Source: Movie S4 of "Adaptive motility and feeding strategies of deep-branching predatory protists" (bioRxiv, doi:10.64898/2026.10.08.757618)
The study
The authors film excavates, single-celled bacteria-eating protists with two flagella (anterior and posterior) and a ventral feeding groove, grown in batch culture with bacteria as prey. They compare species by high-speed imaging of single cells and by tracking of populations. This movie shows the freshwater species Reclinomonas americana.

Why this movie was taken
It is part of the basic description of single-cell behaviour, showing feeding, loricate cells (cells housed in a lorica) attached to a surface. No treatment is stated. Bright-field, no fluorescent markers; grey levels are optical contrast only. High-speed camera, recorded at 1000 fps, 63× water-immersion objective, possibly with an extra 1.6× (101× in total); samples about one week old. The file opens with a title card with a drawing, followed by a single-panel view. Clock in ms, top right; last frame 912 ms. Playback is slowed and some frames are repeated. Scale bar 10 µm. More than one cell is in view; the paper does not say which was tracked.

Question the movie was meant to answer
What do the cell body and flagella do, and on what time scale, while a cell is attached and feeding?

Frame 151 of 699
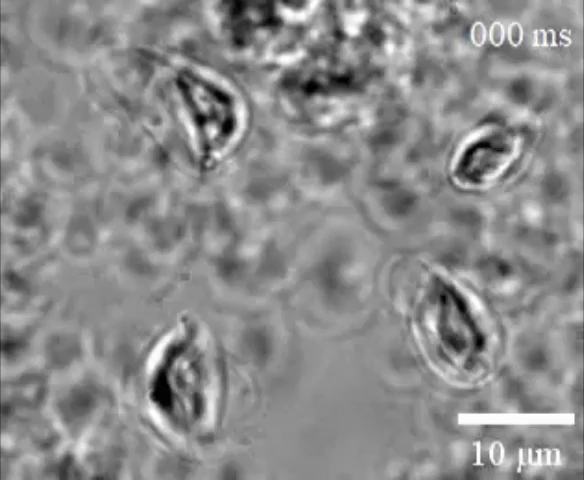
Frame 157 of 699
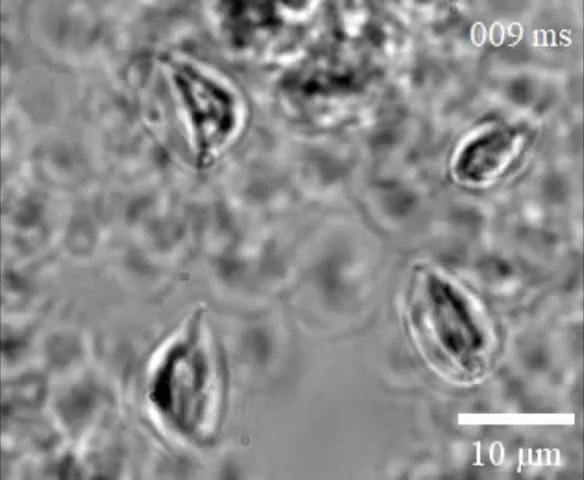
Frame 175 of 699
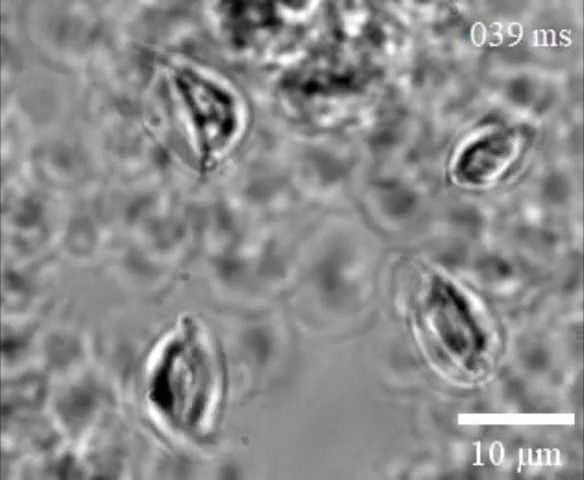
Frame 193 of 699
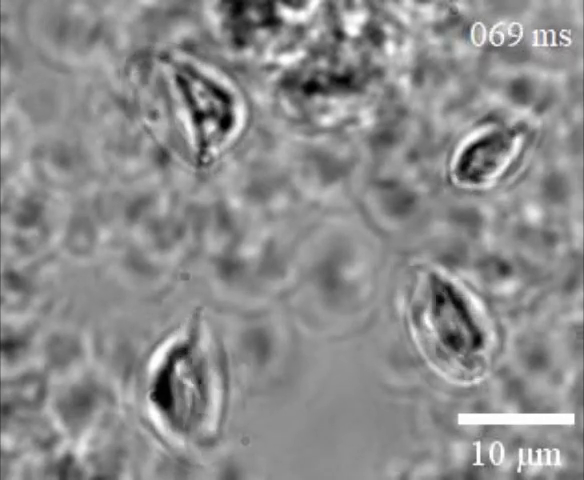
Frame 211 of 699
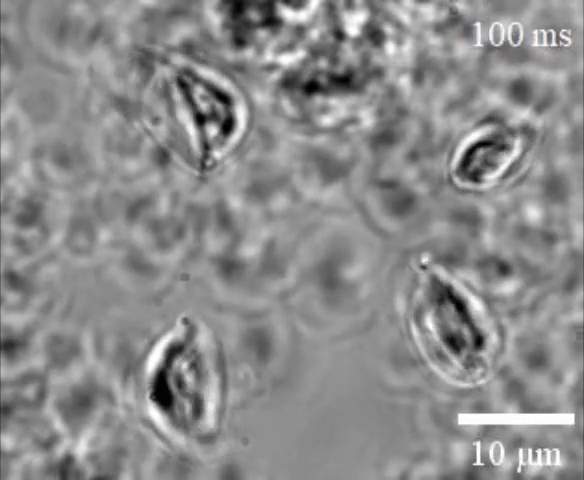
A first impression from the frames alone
The two flagella of one cell run at different stable rates, the posterior always slower, with no visible phase locking. Seen: in the lower-left cell the anterior shape recurs about every 20.2 ms and the groove pattern about every 24.7 ms. When anterior shapes match (542 and 603 ms; 775 and 795 ms), the groove patterns differ. The tracked rates in my notes are 49/40, 51/38, 52/42.5 and 60/50 beats per second. Established: in some algae, fibres joining the basal bodies are needed for flagellar synchrony. Inference: two flagella rooted at the same end here escape both basal and hydrodynamic locking. Their rates differ by about 9-13 per second, so any combined feeding current should be modulated slowly at that difference rate, which could matter for prey capture.

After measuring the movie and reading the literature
Two flagella of a feeding cell beat unlocked
In 4 of 4 attached Reclinomonas cells in one movie, the flagellum in the feeding groove beats 16-24% slower than the front flagellum, and the two drift past each other with no sustained lock during the 0.9 s filmed.

Reclinomonas feeds while held in its lorica, drawing water past a ventral groove. The front flagellum beats in open water, the rear one inside the groove. The first reader proposed that the two run at different stable rates and do not lock.

What was not tested comes first. No recording longer than 0.9 s, no flow measurement and no look at the basal bodies was available, and no other movie of the paper resolves both flagella. Cause and feeding consequence are therefore open.

The observation holds in 4 of 4 cells. With times read from the burned-in clock, each cell has two sharp rates: 49.5 and 40.5 Hz, 51.0 and 38.3, 51.5 and 42.5, 59.8 and 50.0. The slower rate lies in stripes along the groove with a travelling phase, clearly in three cells and less cleanly in the tilted fourth; the faster fills the front arc and rocking body. Empty background shows neither. Local fits keep the two rates at least 7.1 Hz apart throughout, and the front flagellum gains 7 to 10 beats on the rear in 0.79 s. One-to-one locking indices are 0.04-0.06; the best small-integer index is 0.20.

Several results limit the claim. The front flagellum is less stable than stated, wandering by 1.3-3.8 Hz, with a dip in the lower-right cell near 0.43 s. Plateaus on a 40 ms scale are excluded in only two cells; in the others phase unwrapping failed once, and the end of the upper-right trace is not covered. Coupling is not zero with certainty: of two cells examined carefully, the lower-left has a small modulation at the difference frequency, about 0.01 cycle in each flagellum, and the upper-left has none overall, though a cruder analysis and some groove pixels hinted at it. Injected modulation was recovered at 60-75% strength. Optical mixing may contribute. A few minor spectral peaks are unexplained.

The source paper calls the flagella heterodynamic, reports only the 53 Hz body rate and plots it for one cell in Fig. 2j. I found no posterior rate or phase comparison there. Nearest opened work: Neocolponema's anterior beats faster than its posterior (PMC13128348). Phytophthora zoospores show about 70 and 120 Hz. Chlamydomonas locks despite a 30-40% mismatch, larger than in three of these four cells. The 2024 PNAS study could not be opened and may list both rates. What remains new is the phase drift per cell in an attached jakobid: a real, modest new case of a known kind.

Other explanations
1. Groove bands are an optical mixture of anterior beat and body rocking (about 4%): mixing gives sums and differences of existing rates, not a new fundamental with harmonics and its own groove location. Some mixing or real modulation is present (LL intensity at the difference rate 3.7 vs 2.0-2.3 at controls; UL 2.7 vs 2.2-2.4).
2. Aliasing or uneven clock (about 2%): both rates lie well below Nyquist, and the body rate agrees with the authors' 53 +/- 4 Hz from 1000 fps.
3. Higher-order lock: UL is near 4:3 (51.0/38.3), but its index is only 0.20; the other three ratios are 1.19-1.22. About 5%.
4. Intermittent lock over seconds, or very brief plateaus in UR or LR: not excluded.
5. Slow motion is a membrane 'wave' in the groove floor, not the flagellum (about 4%): a steady 38-50 Hz travelling phase fits a flagellum; not separately resolved.

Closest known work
Nearest opened: PMC13128348 (Suzuki-Tellier 2026), excavate-like flagellates with a vaned posterior flagellum: anterior beats faster than posterior in Neocolponema saponarium, 'almost synchronized' in Colponema vietnamica, rates correlated. Same: unequal rates, anterior faster. Differs: motile hunters of other groups; the passages read give mean rates, no phase traces. Left as new: per-cell phase drift in an attached jakobid.
PMC9068220 (opened): Phytophthora zoospores, anterior about 70 Hz, posterior about 120 Hz; opposite order, swimming.
PMC3973360 (opened): Chlamydomonas flagella lock despite a 30-40% intrinsic mismatch, with slips and drifts; here no sustained lock at 19-32%.
PMC7017343 (opened by keyword): heterodynamic algal gaits. PMC12423646 (opened by keyword): review, no relevant rates in the passages seen.
Source ref 10 (Suzuki-Tellier et al., PNAS 2024): NOT accessible. It is cited for the anterior rate of feeding R. americana and may also list the posterior rate.

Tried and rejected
Whole-cycle anterior 'slips' in LR (0.42 s) and UR (0.86 s) in frame-by-frame phases: judged unwrapping errors. LR loop shapes recur near 402, 423, 442 and 464 ms without a lost beat, and the local fit shows only a dip; the UR event is only partly covered (last fit centred at 0.85 s).
UL 4:3 lock: index 0.20, rejected.
Coupling from modulation at the difference frequency: unresolved, clear in LL, not in UL overall.
J. libera comparison: no usable posterior rate.

